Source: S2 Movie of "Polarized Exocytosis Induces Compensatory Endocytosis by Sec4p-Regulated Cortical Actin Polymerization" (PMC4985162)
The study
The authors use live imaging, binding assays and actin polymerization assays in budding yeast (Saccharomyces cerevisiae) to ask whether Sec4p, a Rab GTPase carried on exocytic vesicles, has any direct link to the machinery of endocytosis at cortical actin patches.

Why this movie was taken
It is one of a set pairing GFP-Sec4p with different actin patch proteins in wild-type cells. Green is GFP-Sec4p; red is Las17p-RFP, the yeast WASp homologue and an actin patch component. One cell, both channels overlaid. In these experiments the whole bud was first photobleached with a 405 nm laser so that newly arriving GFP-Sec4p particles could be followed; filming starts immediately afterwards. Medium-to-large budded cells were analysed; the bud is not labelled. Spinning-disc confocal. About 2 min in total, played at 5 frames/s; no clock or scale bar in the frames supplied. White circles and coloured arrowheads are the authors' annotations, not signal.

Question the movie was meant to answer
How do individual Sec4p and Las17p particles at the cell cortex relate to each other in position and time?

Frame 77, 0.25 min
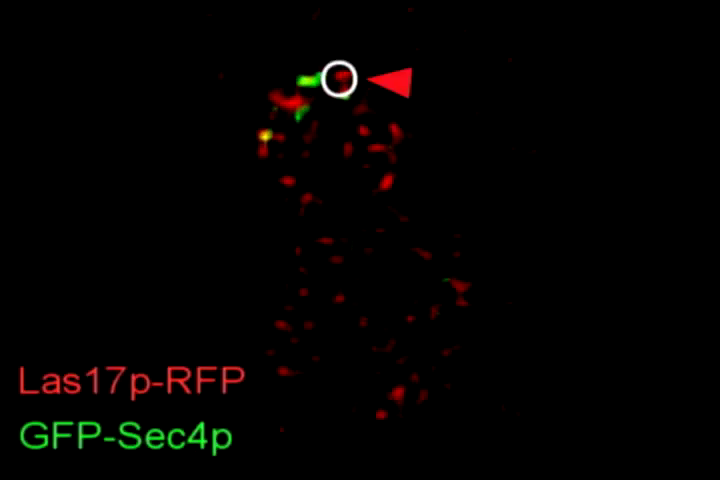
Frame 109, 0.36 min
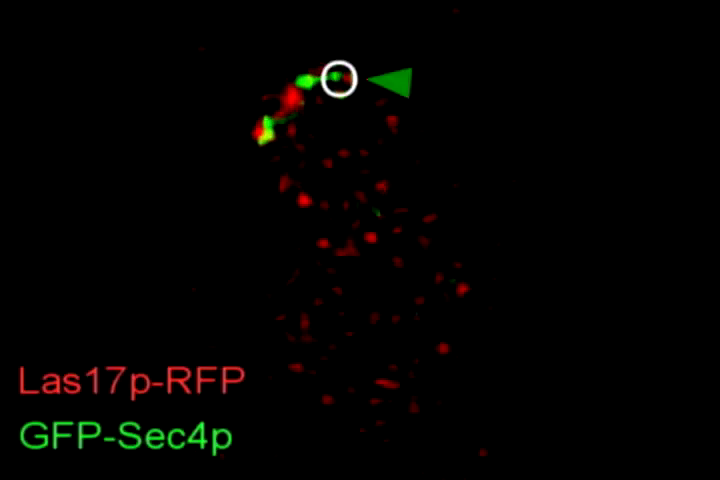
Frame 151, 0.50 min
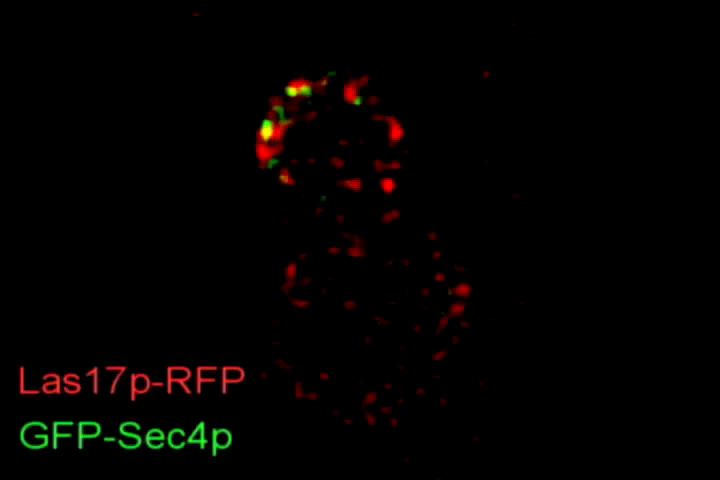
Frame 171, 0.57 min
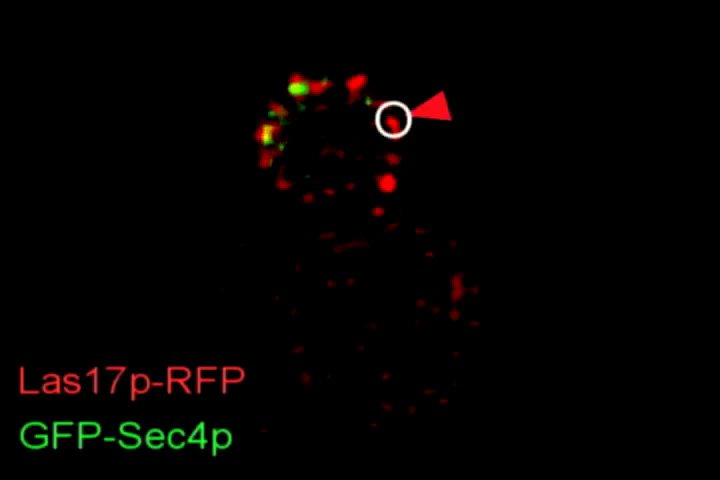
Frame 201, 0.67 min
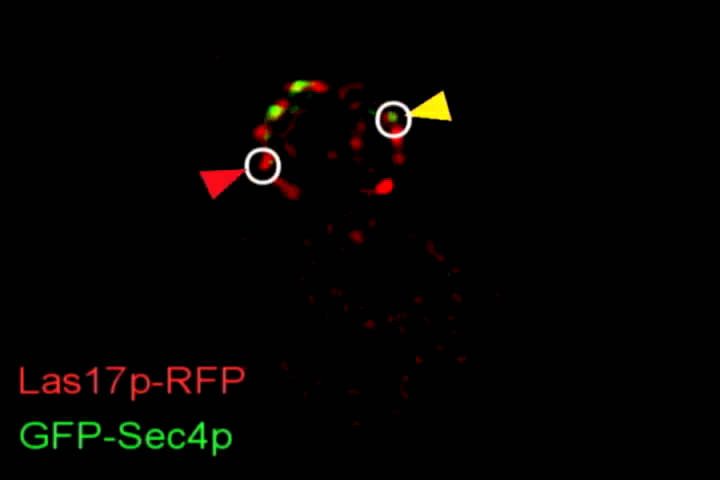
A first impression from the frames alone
Sec4p sits in nearly stationary cortical foci for roughly 25 s each, and they switch on and off one after another. In the sampled frames at least three Sec4p foci keep almost the same position for about 24-27 s. One fades near 0.63-0.67 min just as the next becomes prominent closer to the tip; the third circled site then becomes the long-lived focus. The notes treat long persistence mainly as a feature of the third site, but it looks general on this flank. Other work cited in the notes gives about 5 s of tethering per vesicle and about 30 s for a Las17p patch, so these lifetimes are closer to that of a patch. Inference: each focus may be a cortical station that serves several vesicles in turn, or Sec4p may be held by the patch itself rather than by one docked vesicle. Identity between sampled images is assumed.

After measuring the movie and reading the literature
Sec4 spots stay put for half a minute
Some spots of the secretion protein Sec4 stay in one place on a yeast bud for about 20-30 seconds, which may be several vesicles using one docking spot (described in 2022), although repeated brightening was seen in only a minority of the spots measured.

First, what cannot be shown. Whether the long-lived Sec4 spots are chains of vesicles needs fast imaging with a second vesicle marker, and whether Las17p holds them needs bleaching or a mutant. Neither is in these movies. The one test of repeated arrival that could be run came out mostly against it as a general rule: two clear brightness peaks in 4 of 11 long foci, robust to disc size in 2 of 11, and the same test also fires on red-only patches.

What is seen is narrower than the first reader wrote. Two of the three named foci hold their place within about 2 px and stay above half-brightness for 26 and 30 s before ending sharply. The third, at the tip, is a drifting 67 s structure. Among 11 long-lived foci chosen in this movie and the Abp1p movie, 7 pass 20 s; they were picked for length, and most Sec4 tracks are short. The hand-over is clean for the first pair only; the second and circled foci coexist for about 16 s. Times rest on the captioned 2 min, with signs of repeated or blended frames.

The cause is open. The second focus looks most like reuse: it brightens twice, 14 s apart, with a green streak beside it before the second rise, and its position had been occupied and emptied earlier. The first focus, which I had also called double-peaked, has one peak by test. Las17p rises and falls with Sec4p in three of six foci and not in the other three. At the circled site red drops early but partly returns, so that site does not rule out holding by the patch. A single slow vesicle also remains possible for the single-peaked foci.

The source paper's Fig 1 kymographs already show Sec4p held still for about 18-25 s, without a lifetime or site reuse in the passages read; Fig 7 draws Sec4p bound to Las17p. The nearest known paper, PMC9671497, describes tethering hot spots with the same probe and says they make slow movies show falsely long dwell times. On that published ground I still prefer hot spots, at about 45%, over patch holding (22%), one long tether (20%) or artefact (13%).

So the persistence is real for a few foci, is visible in the source figure, and has a published explanation. All that is left as new is whether such spots coincide with Las17p patches, which this movie cannot decide.

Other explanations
(1) Sec4p held by the actin patch (source paper's model), about 22%. For: green and red correlate in F1 (0.63), F2 (0.75) and late-tip (0.48), with nearly shared windows (F1 green 73-199, red 67-199). Against: no positive correlation in F4 (-0.03), late-left (0.04), late-right (-0.34): 3 of 6 each way. My earlier case from F4 was too strong: with an unmasked 4 px disc red drops 221 to 65 by frame 259 but partly recovers (175 near frame 349), so it does not stay away. In S4 Abp1p, not Las17p, correlates in 4 of 5 (0.57-0.94) and not in the fifth (-0.41); fading of both channels can inflate this. Needs single-focus bleaching or a Las17p mutant: not available. (2) One vesicle tethered unusually long, about 20%. For: most long foci have one peak; GFP on Sec4 lengthens tethering when no untagged Sec4 is present. Against: F2's two peaks and refilling; GFP-SEC4 here is listed on CEN plasmids, so untagged Sec4 is probably present (inference). (3) Display artefact or merged neighbours, about 13%: clipping, possible frame blending, crowded flank.

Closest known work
PMC9671497 (opened): GFP-Sec4 in budding yeast at 176 ms. Same: transient 'tethering hot-spots' where vesicles tether sequentially and/or simultaneously and look like one long-lived event at low time resolution; single tether about 5 s; older 15-18 s haploid values put down to slow imaging and hot spots; Boi2 patches (median 16.5 s) a possible base. Differs: my keyword search found no Las17p comparison, and it says hot-spot frequency cannot yet be quantified. PMC4985162 (source, opened): static Sec4p kymographs, treated as single particles. Alfaro 2011 and Donovan & Bretscher 2015 known only through PMC9671497. Left as new: only the untested question whether hot spots coincide with Las17p patches.

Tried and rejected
Two peaks in F1, claimed in my first draft, failed a prominence test. F4 red loss as strong evidence against patch holding: weakened by partial red recovery. Tip focus as a 25 s unit: rejected. Drift by phase correlation failed, so drift was not measured directly; stability is judged from tracks. The first S4 peak test ran out of memory and was rerun. Chance test for site reuse and vesicle step counting: not possible (few foci; saturation).

